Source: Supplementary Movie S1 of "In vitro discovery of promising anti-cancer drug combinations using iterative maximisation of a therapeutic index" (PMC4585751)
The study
The authors use a semi-automated, iterative search to look for anti-cancer drug combinations, scoring each by its toxicity to colorectal cancer cell lines against its toxicity to a reference cell line. They then examine selected combinations further, including how they might act.

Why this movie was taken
It follows MelJusoYFP cells (a human melanoma line carrying YFP) treated with 17-AAG (a heat shock protein inhibitor), Afungin (an antifungal substance) and Trichostatin A (a histone deacetylase inhibitor) together. Companion movies show the same cells with 17-AAG alone (S2) or Bortezomib, a proteasome inhibitor (S3). Single panel: grey transmitted-light image, with green presumably YFP. Lines of this name are often used as reporters in which YFP builds up when proteasomal degradation is blocked, but the text available does not confirm this. Doses are not stated. Printed clock: day 0, 0:00 to day 2, 22:00 (70 h); about 75 distinct frames, so roughly 1 h apart. Scale bar 200 µm.

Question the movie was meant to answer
Under the three-drug treatment, do the cells' appearance, number or YFP signal change over time, and if so, when?

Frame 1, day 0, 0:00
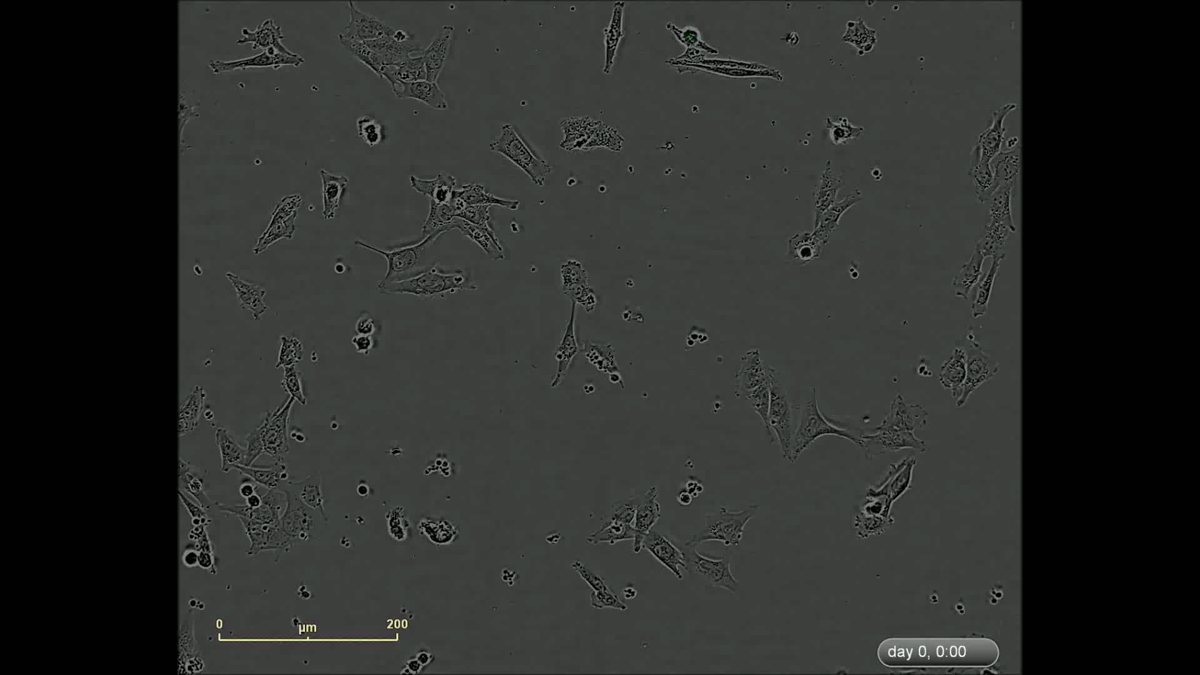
Human melanoma cells are growing sparsely on the culture surface, most still attached and spread at the first time point. Singly or in small groups, they stretch into spindle and polygonal shapes with long processes, and nuclei are discernible in the flattest ones. That shape depends on adhesions and a tensioned cytoskeleton, so it is a useful readout of health. The open space around them leaves room to migrate and divide.

From other work, 17-AAG blocks Hsp90, so client proteins, including growth and survival kinases, misfold and go to the proteasome. Trichostatin A blocks histone deacetylases, changing transcription and, through HDAC6, probably weakening Hsp90 further. Afungin's contribution is not given. Together they could overload protein quality control and push cells toward arrest or death.

YFP is barely detectable, apart from one faintly positive cell in a small group. If this is a degradation reporter, proteasomes are clearing it in nearly all cells. A later rise could mean impaired clearance, but also stronger reporter transcription under Trichostatin A.

Some cells are already rounded or granular, and clusters of small round bodies, probably remnants of dead cells, lie between them. This background stress or death must be discounted when judging the drugs; a single frame cannot show when it arose.

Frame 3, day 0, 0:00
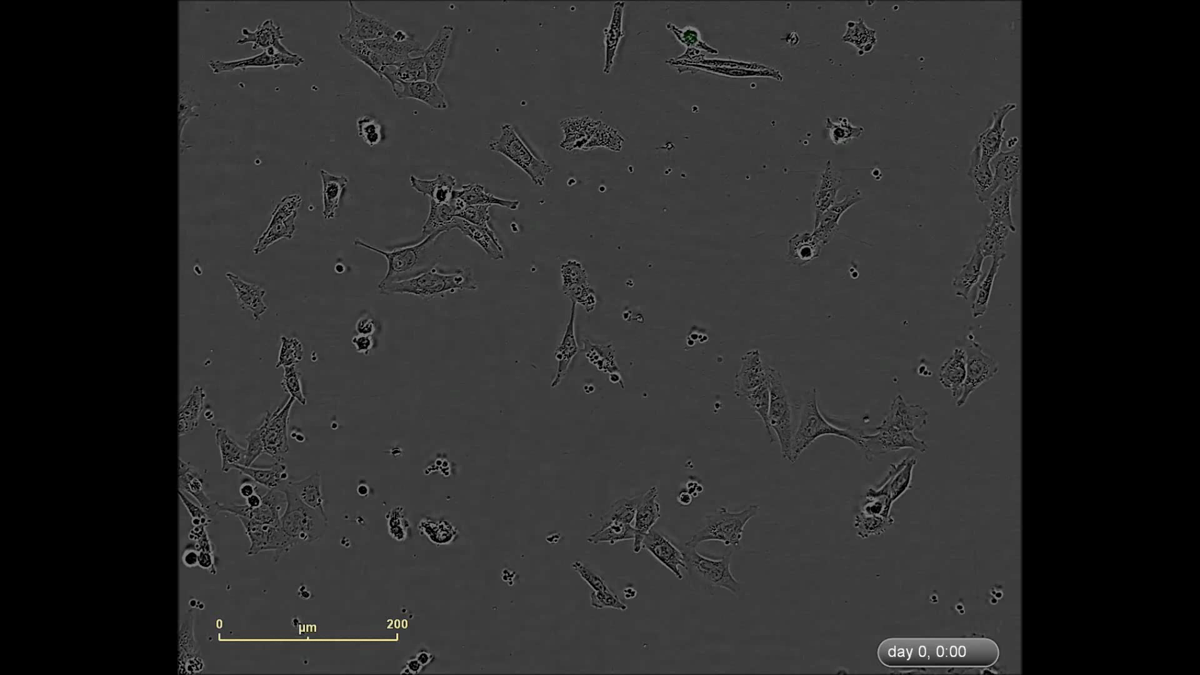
The melanoma cells have not changed: the printed clock still reads 0:00, and every attached cell, process, rounded body and fragment cluster keeps its place and outline, so this is the same biological moment shown again and not evidence that the cells are stable under the drugs. YFP is still confined to the one cell in its small group; the faint overall tint fades equally over cells and empty background, so it is a display effect and not loss of reporter protein.

This remains the baseline. With no elapsed time on the clock, it can show neither a drug response nor whether the rounded, granular cells are dying or only poorly spread. Later frames will have to show whether they re-spread, divide or break up.

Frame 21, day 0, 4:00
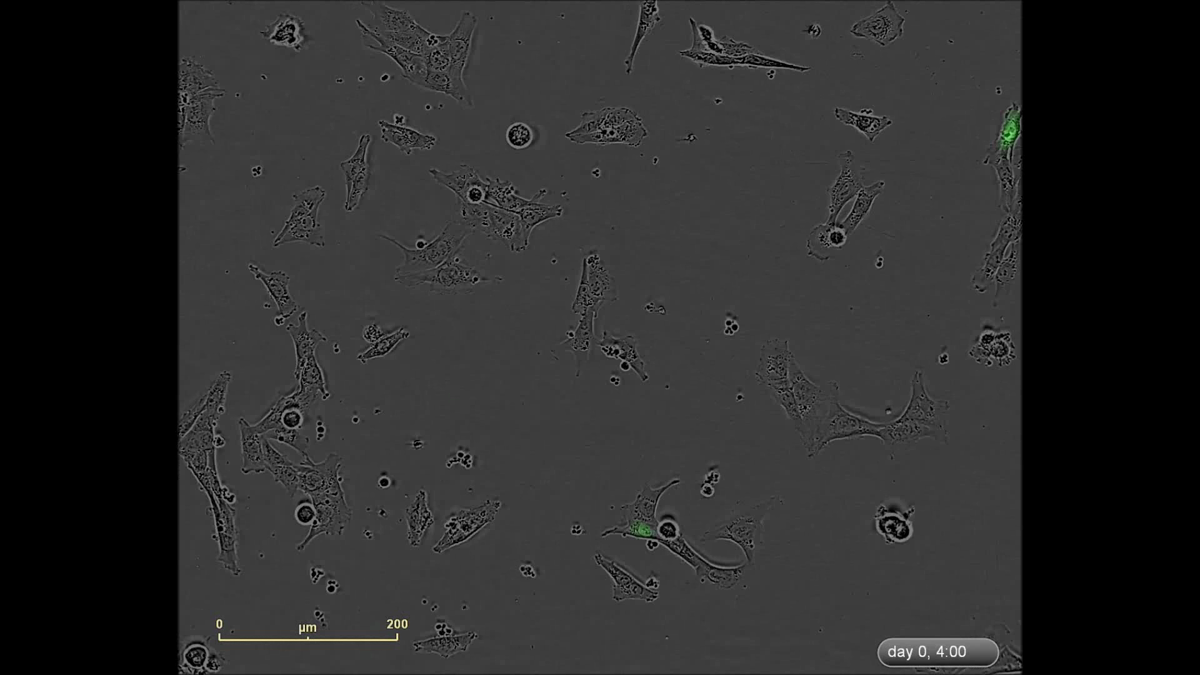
The melanoma cells are still mostly attached, motile and reshaping four hours in, and a few individuals begin to accumulate YFP while the first positive cell loses it. That first cell, a smooth sphere that was brighter at 2 h than at 0:00, is replaced by 4 h by two equal, compact, YFP-negative bodies pressed end to end. This looks like two daughters just after division, so the reporter was lost around probable mitosis and not through visible rupture.

A cell in the elongated chain at the field's edge is positive by 2 h and more than doubles its signal by 4 h. Another, in the lower cluster, shows only a trace at 2 h and clear signal at 4 h, strongest over what is probably the nucleus. Most neighbours stay dark. Impaired proteasomal clearance, perhaps overloaded by Hsp90 clients, or Trichostatin A-driven transcription could explain the rises.

Several compact cells have re-spread into spindles, correcting my earlier reading: part of that rounding was poor spreading, not death. Meanwhile other spread cells have become smooth spheres. That fits mitotic entry as well as detachment before death; whether they divide, re-spread or fragment will decide.

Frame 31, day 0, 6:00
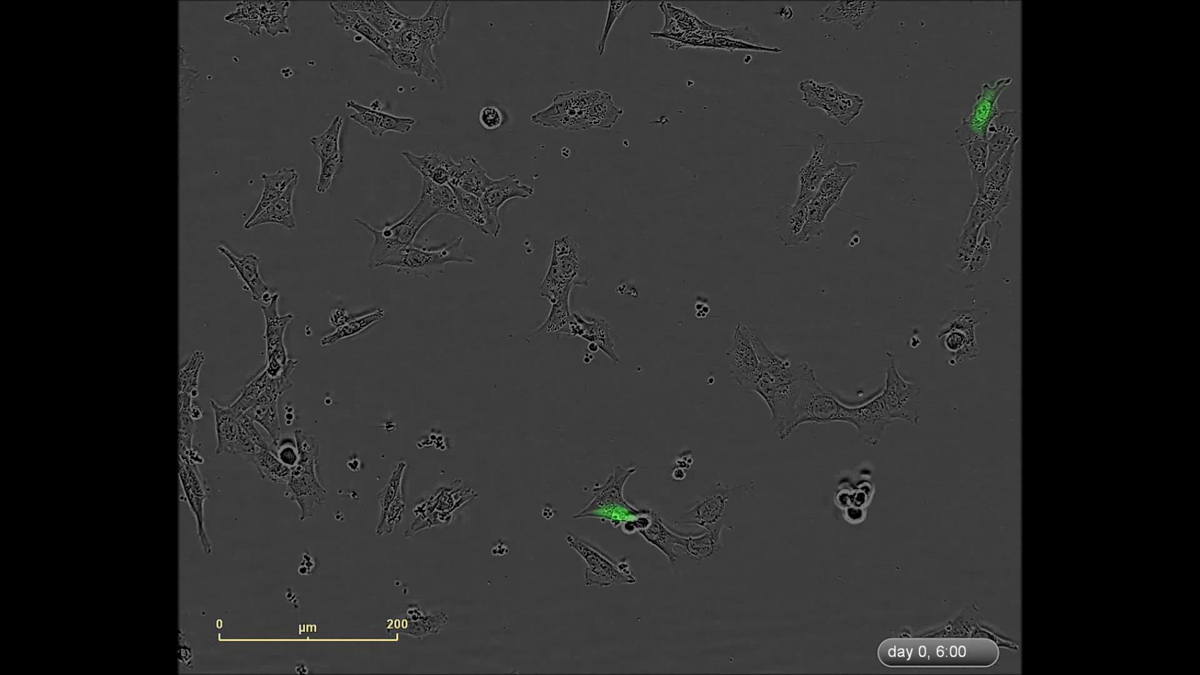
The melanoma cells are probably still completing divisions while others detach, and one cell's reporter is building up fast. YFP has risen about fourfold since 4 h in the lower cluster's positive cell, filling its body and reaching into its tapering ends, so synthesis outruns clearance. The positive cell in the edge chain stays bright and well spread, so accumulation does not by itself mean immediate death. No other cell has clearly turned positive; impaired clearance and Trichostatin A-driven expression are still indistinguishable.

The smooth sphere touching the brightening cell is replaced by two smaller, equal round bodies with no debris, more likely daughters than fragments. In the top group, the two compact bodies at the site of the first positive cell have already flattened, as healthy daughters would. Spheres on two other groups have vanished, leaving flat cells, so these probably re-spread too.

The small group near the field's lower right, two or more cells that had rounded up by 4 h, is now a loose cluster of smooth spheres. Large blebs, daughter cells or early fragmentation could each give this, and nothing yet shows death. Two compact cells have clearly extended lamellae, so rounding here is often reversible.

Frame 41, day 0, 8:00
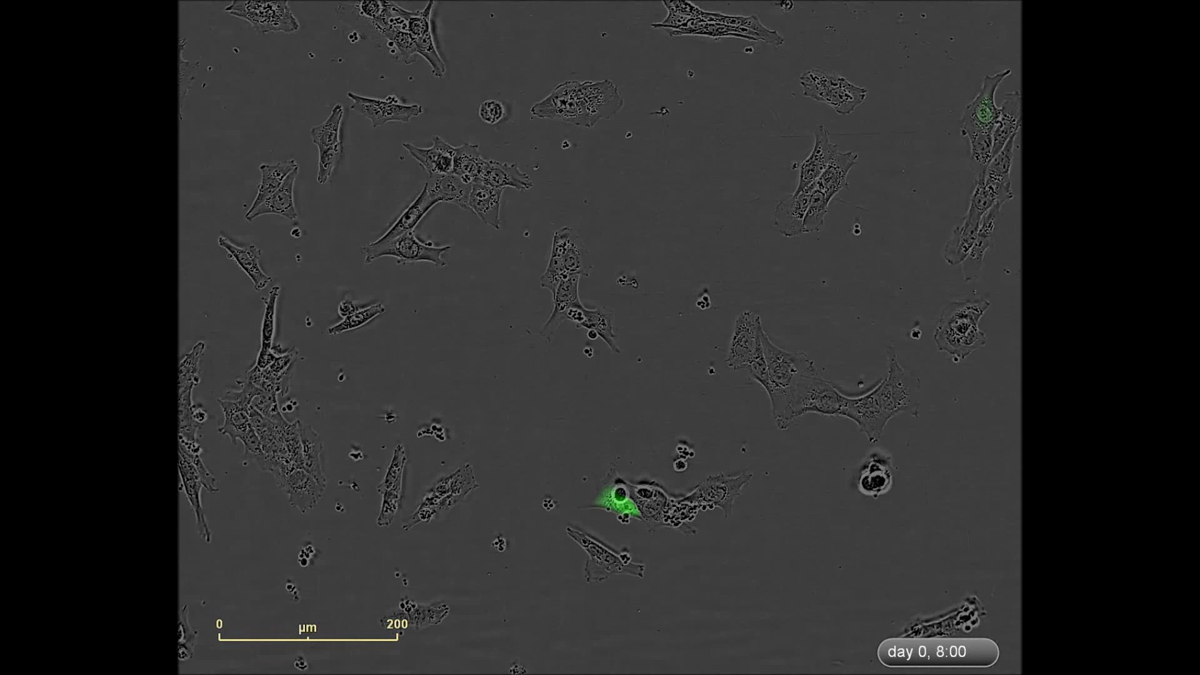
Reporter loss and cell damage are coming apart: one positive cell is losing YFP while still alive, and a YFP-negative cell blebs heavily. In the edge chain, displayed YFP drops about fivefold to a faint signal around or over the nucleus while the cell stays attached and spread. That fits continued degradation after a pulse of expression or a transient block better than leakage from a dying cell.

The lower cluster's positive cell stays bright and broadens. The two small bodies beside it have separated, one now resting on the positive cell and the other beginning to flatten, as expected of recent daughters. Its unlabelled triangular neighbour has withdrawn its upper process, leaving probable retraction remnants. Farther along the cluster, a flat, YFP-negative cell has become a mass of small blebs. Apoptosis is likely, though blebbing alone can be reversed; either way, visible YFP does not precede it. A cell at the lower field edge also blebs at one end.

The isolated cluster of spheres has drawn into a compact rounded body without shedding debris, so its cells have not fragmented and their fate is open. Elsewhere, most cells remain spread.

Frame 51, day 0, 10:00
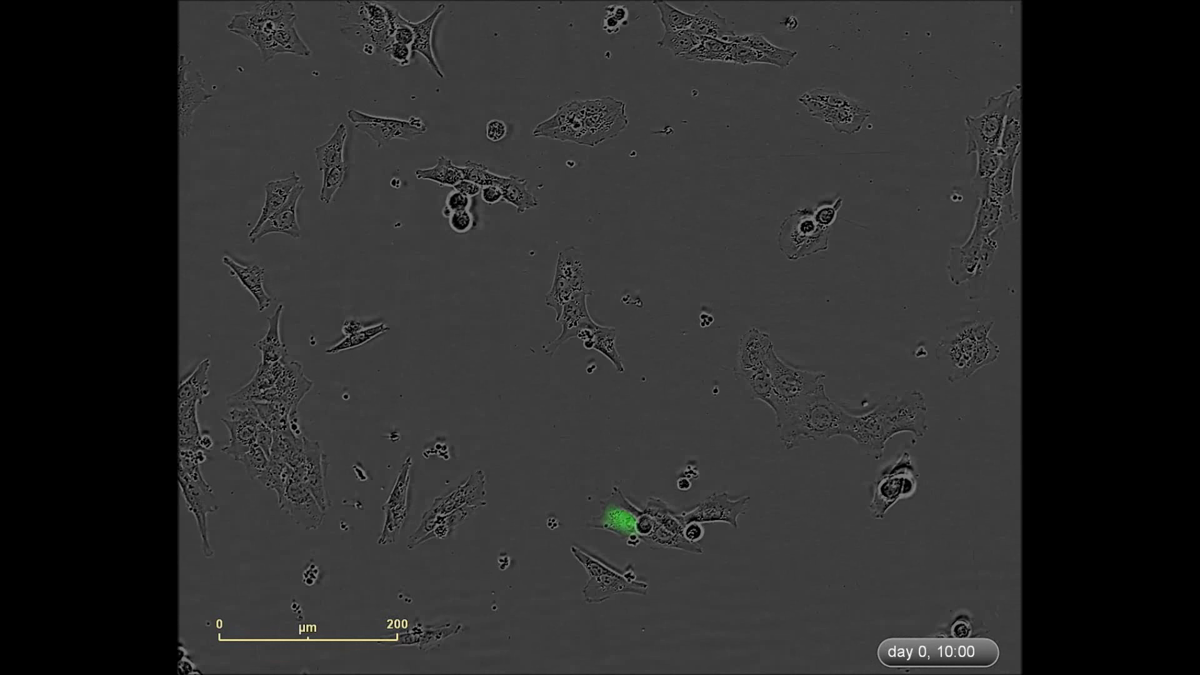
Many melanoma cells are rapidly letting go of the substrate and rounding, while others re-spread. In the branched upper cluster, the two spindle cells below have gone and paired smooth spheres sit at its edge; similar pairs appear on the small group across the field and the top cluster. Pairs of similar size fit recent division, but could equally be neighbours losing adhesion under stress, or in mitotic arrest. Re-spreading or blebbing will decide.

The isolated compact body now has tapered, attached tips on either side, with round bodies still on it, so its cells are alive and re-adhering. In the lower cluster, a single smooth sphere replaces most of the bleb mass, consistent with collapse of a dying cell or bleb retraction, which makes apoptosis there less certain.

YFP has disappeared from the edge-chain cell, which remains attached and spread, supporting a transient pulse. The lower-cluster cell keeps its signal, now mainly central, with thin unlabelled margins. No new cell is clearly positive, so widespread rounding is occurring without detectable YFP.

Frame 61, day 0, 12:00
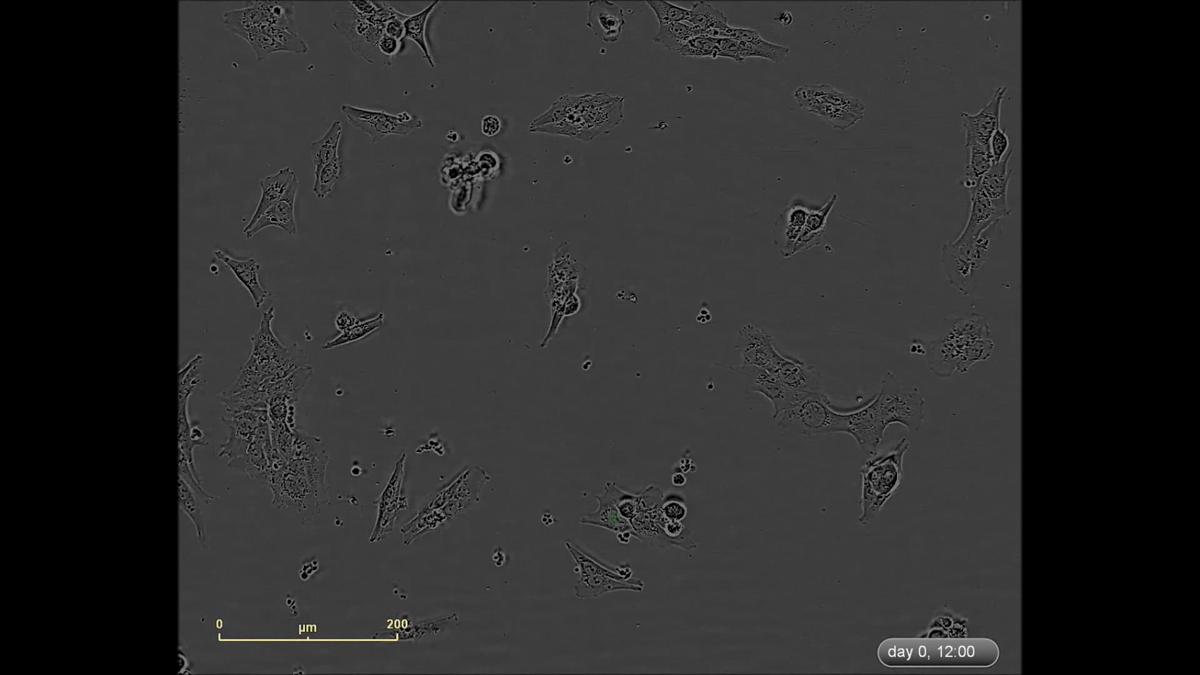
The last bright melanoma cell is now clearing its YFP while staying attached, repeating the rise and fall seen in the edge chain. Its displayed signal drops about 25-fold within two hours to a faint patch in the cell body, yet its lamella remains spread and its outline intact, which argues against leakage through a ruptured membrane. Rapid loss from an intact cell implies that degradation is working in it; whether proteasome capacity recovered or reporter synthesis stopped cannot be told. No neighbour has turned positive, so nothing here suggests a sustained, population-wide block.

Meanwhile the branched upper cluster collapses into a knot of round, blebbing bodies, its flat cells losing adhesion together. That makes recent division a weaker explanation for its earlier paired spheres and favours stress or early death, without visible YFP. In the lower cluster, the far spread cell has withdrawn and two spheres now sit there.

Rounding is still not a commitment to die: the isolated group that had balled up at 4 to 8 h has now flattened into a spindle with long tapered ends beside the right-hand branched group.

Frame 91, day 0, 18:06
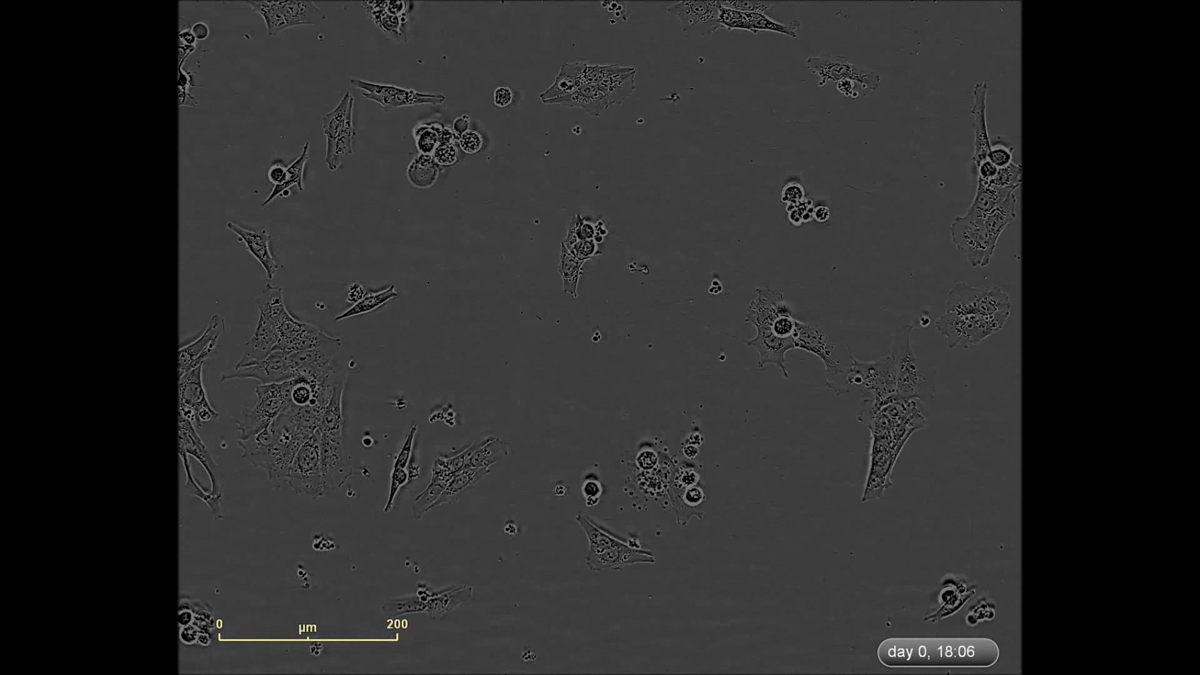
The combined treatment period now brings death to groups of melanoma cells, and some deaths reach a late stage. The branched upper cluster separates into granular spheres by 16:00, and by 18:06 one carries a pale, ballooned body, suggesting that membranes are failing and water is entering, as in secondary necrosis. This supports stress-driven collapse there. The small group across the field, partly attached at 14:00, rounds by 16:00 into a clump of granular bodies.

The lower cluster has no detectable YFP by 14:00 while still spread, then contracts by 16:00. One cell is now a compact sphere, probably the formerly positive one, and another a granular mass ringed by small fragments. Because YFP went first, failing protein synthesis before death could explain its loss as well as restored degradation could.

The right-hand branched group breaks at 14:00 when its bridging cell gives way and a sphere appears; a blebbing knot at 16:00 becomes a smooth sphere by 18:06. Yet the spindle that had re-spread nearby has meanwhile joined the group's other half, so adhesion is lost and regained side by side. No cell visibly accumulates YFP. The large flat group stays spread with one rounded cell, and several spindles persist.

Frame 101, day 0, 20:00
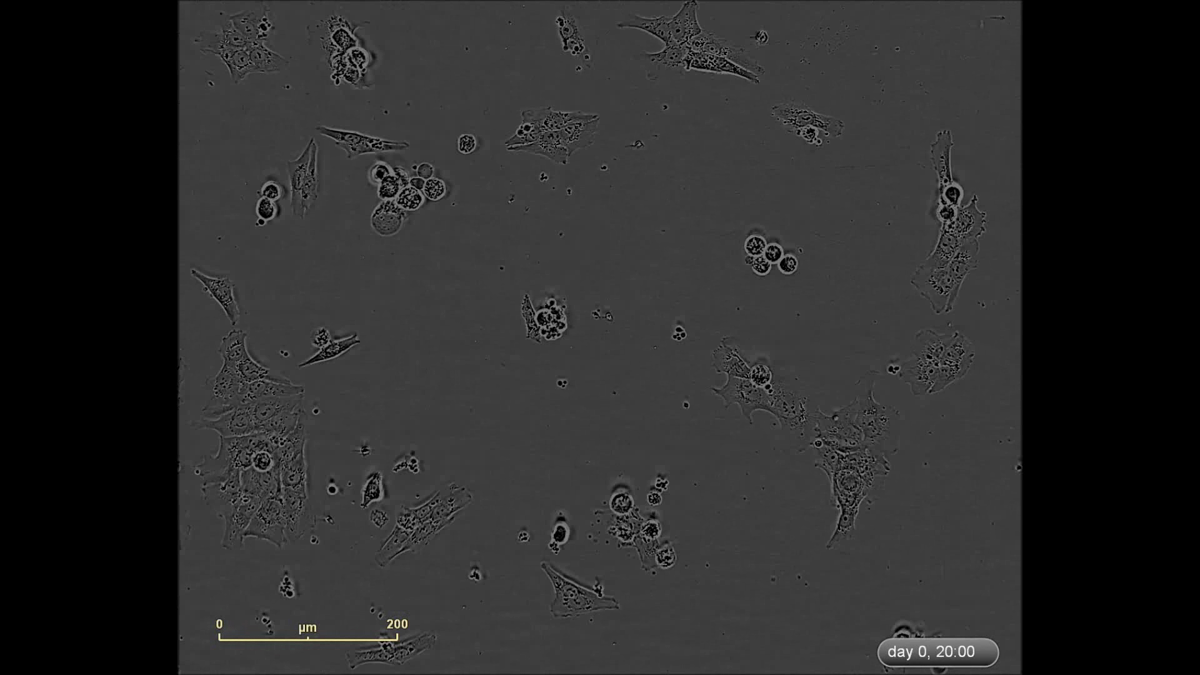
Death is now spreading from the larger clusters to small groups and solitary melanoma cells, which lose adhesion within the two-hour interval. Near the branched cluster, the last spindle of a former pair, already carrying its rounded partner, pulls in its tips, leaving two round bodies. The slim spindle beside the flat polygonal patch has contracted to a compact, condensed form. The elongated central group is now mostly a knot of spheres and blebs with a shrunken, still-flat remnant, which suggests strong cortical contraction and probably apoptosis in more than one of its cells.

Earlier casualties continue along the same course: the small group across the field resolves into separate granular spheres, and the lower cluster's last attached cytoplasm thins between rounded cells. The branched cluster keeps its ballooned body, consistent with irreversible membrane failure.

No YFP is detectable in living or dying cells, so reporter accumulation does not accompany this wave. The large flat group and several polygonal cells remain spread, so sensitivity or timing still differs. Cells lost at the field's edge reflect a shift of view, not death.

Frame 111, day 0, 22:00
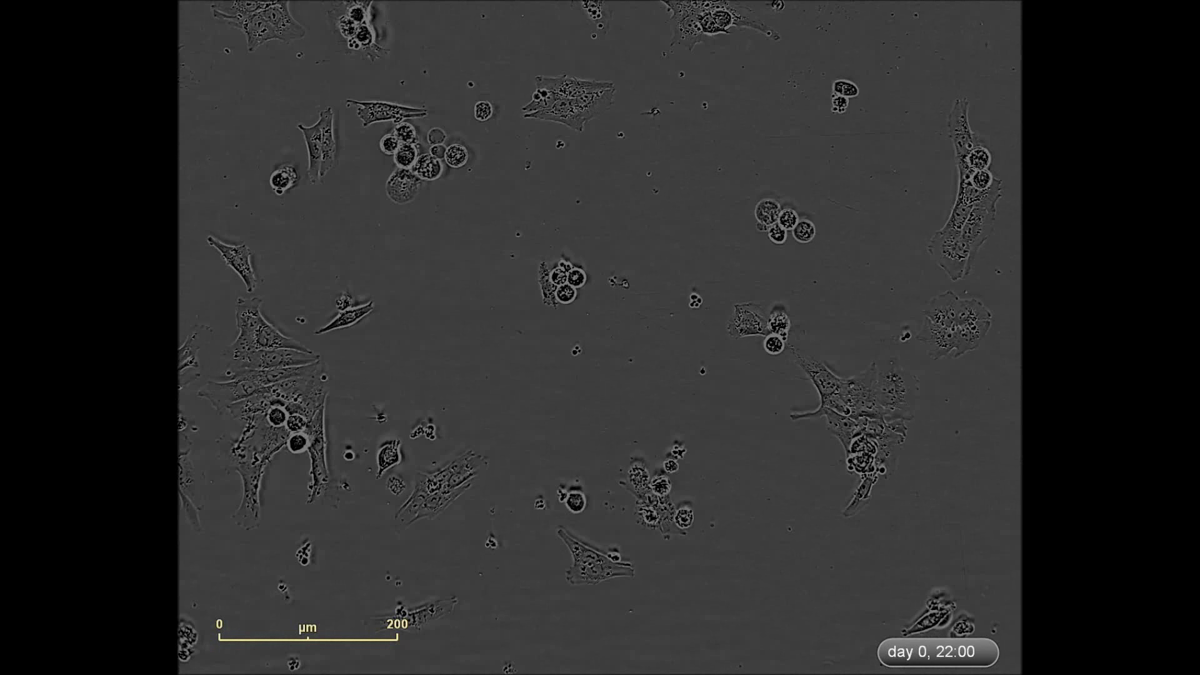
The wave of detachment has now reached the large flat group, which had held out longest. Three spheres sit where there was one, and a gap opens where interior cells had spread, leaving narrow strips as the neighbours lose shared attachment. The branched group across the field also contracts around a new rounded knot, and the adjoining small group loses spread area and gains a second sphere. Adhesion and survival signalling, which depend partly on Hsp90 clients, are probably failing here too, though mitotic rounding could explain some individual spheres.

An isolated oval cell has collapsed into small round bodies. In the lower cluster, one sphere loses its sharp refractile rim and becomes granular, suggesting membrane failure. The central knot resolves into a few smooth spheres beside the flat remnant, so several cells have rounded there and much of the earlier blebbing has been drawn in.

Several spindles and polygonal cells persist, and YFP remains undetectable.

